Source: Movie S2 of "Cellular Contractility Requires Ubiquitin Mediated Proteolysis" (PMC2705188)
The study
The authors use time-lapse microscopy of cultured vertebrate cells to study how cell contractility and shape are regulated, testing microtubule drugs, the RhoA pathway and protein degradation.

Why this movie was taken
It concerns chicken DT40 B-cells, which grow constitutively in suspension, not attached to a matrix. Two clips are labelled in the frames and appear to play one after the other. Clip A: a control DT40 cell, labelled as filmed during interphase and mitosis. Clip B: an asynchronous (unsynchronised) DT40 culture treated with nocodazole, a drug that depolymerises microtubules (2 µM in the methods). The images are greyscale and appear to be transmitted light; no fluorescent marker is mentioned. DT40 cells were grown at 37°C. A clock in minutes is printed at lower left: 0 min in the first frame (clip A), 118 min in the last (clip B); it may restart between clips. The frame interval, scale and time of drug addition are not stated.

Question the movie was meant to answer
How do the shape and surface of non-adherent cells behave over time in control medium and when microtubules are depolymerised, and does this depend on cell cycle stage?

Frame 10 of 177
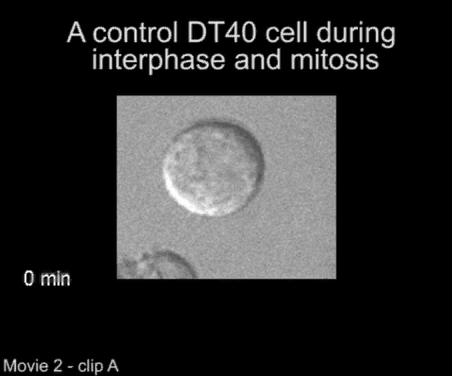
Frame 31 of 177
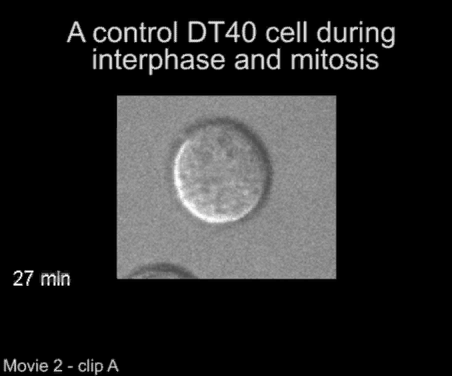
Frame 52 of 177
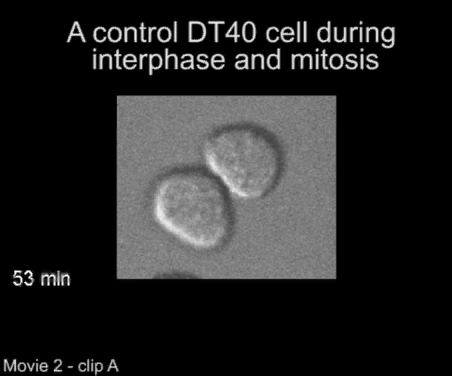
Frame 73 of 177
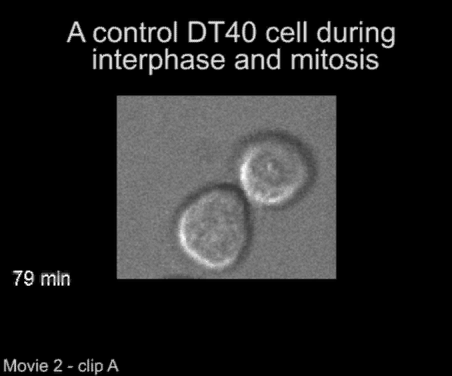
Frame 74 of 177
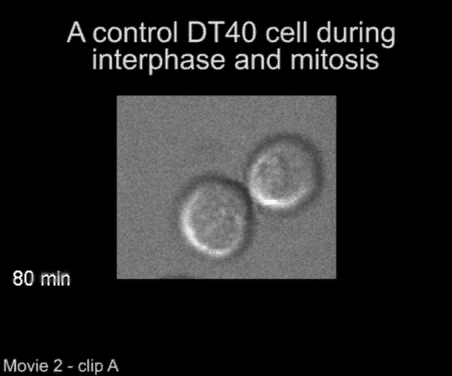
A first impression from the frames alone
Control cell and its neighbour both lose surface roughness over the same interval. Seen: the neighbour has a ragged margin at 0, 5 and 12 min (frames 10, 14, 19), and its visible edge is a smooth dome from about 18 min (frames 24, 29, 31, 33, 38). The followed cell shows spikes, a bulge and a notch until about 13 min and is smooth afterwards. Inference: if both cells quieted together, the early activity may reflect a shared cause such as handling, temperature or medium settling at the start of filming. It would then not come only from the followed cell leaving interphase. This weakens the notes' reading that pre-mitotic bulging versus mitotic quiet is a cell cycle effect. Caveat: only a slice of the neighbour is visible, and its ragged flank may simply have drifted out of the field or been attached debris.

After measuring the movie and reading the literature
Two neighbouring cells go smooth, not quite together
A B cell that will soon divide and the visible edge of one neighbour both become smooth within the first 20 minutes of filming, but their main changes come about 13 minutes apart, and two cells cannot show whether filming conditions or the cell cycle is the cause.

The tests that would settle this cannot be run: only a cropped panel with one whole untreated cell and the top of one neighbour is available, with no DNA marker and no second control movie. Everything about cause is inference.

What is seen: the neighbour carries beaded and lobed material on its margin through frame 22 (about 16 min) and is a smooth dome from frame 24. Its fine roughness falls from a median of 1.20 to 0.56 px, without overlap between 13 early and 13 late frames. The fall survives cutting the frames to a common height, where the ranges just touch, and blurring the early frames. Sinking alone is not the answer, because at frames 31 and 34 the cell is back at the same visible height and still smooth. A rough flank turning away, or debris coming off, is not excluded, as the roughness is mainly on one side.

The followed cell also calms, but on a different schedule. Spikes and a large bulge fill frames 11-13; frame-to-frame change is 0.22 there and 0.12-0.17 until it elongates before furrowing. Later there are only small spikes and notches, with traces to about 19 min. The best change point is frame 14 (5 min) for the followed cell and frame 24 (18 min) for the neighbour, about 13 min apart. After the burst, any further step down is slight or absent (p=0.03 to 0.31, depending on the split), and outline measures show no early-late difference. 'Over the same interval' is thus true only loosely, which is why I now call the observation partly confirmed.

Does this suggest a shared start-of-filming cause? It cannot be excluded (about 0.25). Slightly better supported (about 0.5) is coincidence: one cell approaching mitosis, the other losing or turning away a rough patch. The followed cell's quiet ends in furrowing at about 39 min, as expected from published work in HeLa cells, where rounding starts in prophase and blebs are rare in early mitosis but return at division. The daughters reshape at 42-50 min. The neighbour looks smooth then, but only about 8 px of it show, so this is weak evidence. Dishes were seeded the day before filming; time on the stage is not stated.

The reader's caution stands in a narrower form: with one followed cell, time since filming began and approach to mitosis cannot be separated, and this neighbour, of unknown cell cycle stage, does not separate them. In the passages, Figure 4 and Table 1 that I looked at, the paper reports nothing on untreated interphase activity and makes no claim this would overturn.

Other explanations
Shared start-of-filming cause (temperature, medium motion, handling), about 0.25. For: both cells are active in the first minutes and calmer afterwards, and the neighbour is not seen to roughen again. Against: the change points are about 13 min apart, though cells could respond to one cause at different speeds; seeded a day earlier, though time on the stage is unstated. In clip B whole-field change does not clearly decline (rho -0.17, p=0.10), but those cells are drugged, so this is not a real test.
Cropping, rotation, attached debris or defocus making the neighbour look smooth, about 0.2. For: the visible slice shrinks; roughness is mostly on one flank; loose specks float nearby at frames 17 and 20. Against: equal-height and imposed-blur tests leave the difference. Rotation and debris loss are not excluded by any test.
Neighbour also entering mitosis, about 0.05. For: it becomes smooth. Against: no division seen in its slice up to frame 60, but most of it lies outside the panel.

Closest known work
Nearest opened: PMC7423972 (passages), a review: cortical tension of rounded non-adherent HeLa cells rises from 0.2 to 1.6 mN/m in mitosis, blebs are rare in early mitosis, and polar blebs appear at division. Same: quiet before furrowing, then bulging, as in the followed cell and daughters. Differs: not DT40, no neighbour. 
PMC3763371 (opened, passages): HeLa rounding starts in early prophase through Ect2, RhoA and myosin II. Differs: adherent cells.
PMC12750452 (opened, passages): control mitotic cells stay round; losing astral microtubules and Aurora B deforms them. Differs: adherent, drug-treated.
PMC2198941 (abstract only): surface area falls from prophase to metaphase in adherent and non-adherent cells. PMC8823707 (abstract only): DT40 mitotic entry, no surface shape.
What is left as new: only a loose coincidence in one neighbour. I found no paper on early filming activity shared by neighbouring DT40 cells, in 8 searches of titles and abstracts.

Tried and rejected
Threshold outlines of the followed cell: broke on the shaded relief contrast or traced noise. Dynamic-programming outline: mis-traced frames 11-13 and showed no early-late difference. Circle fit of the neighbour's top: outliers in both periods. Rim width as a focus gauge: 12.75 px early, 11.5 px late, opposite to the broadening seen by eye, so no focus change is established; I imposed blur instead. The change-point test used rounded values copied from checks, with frames treated as independent. One script failed. Movies S3 and S4 show adherent cells and do not test this.

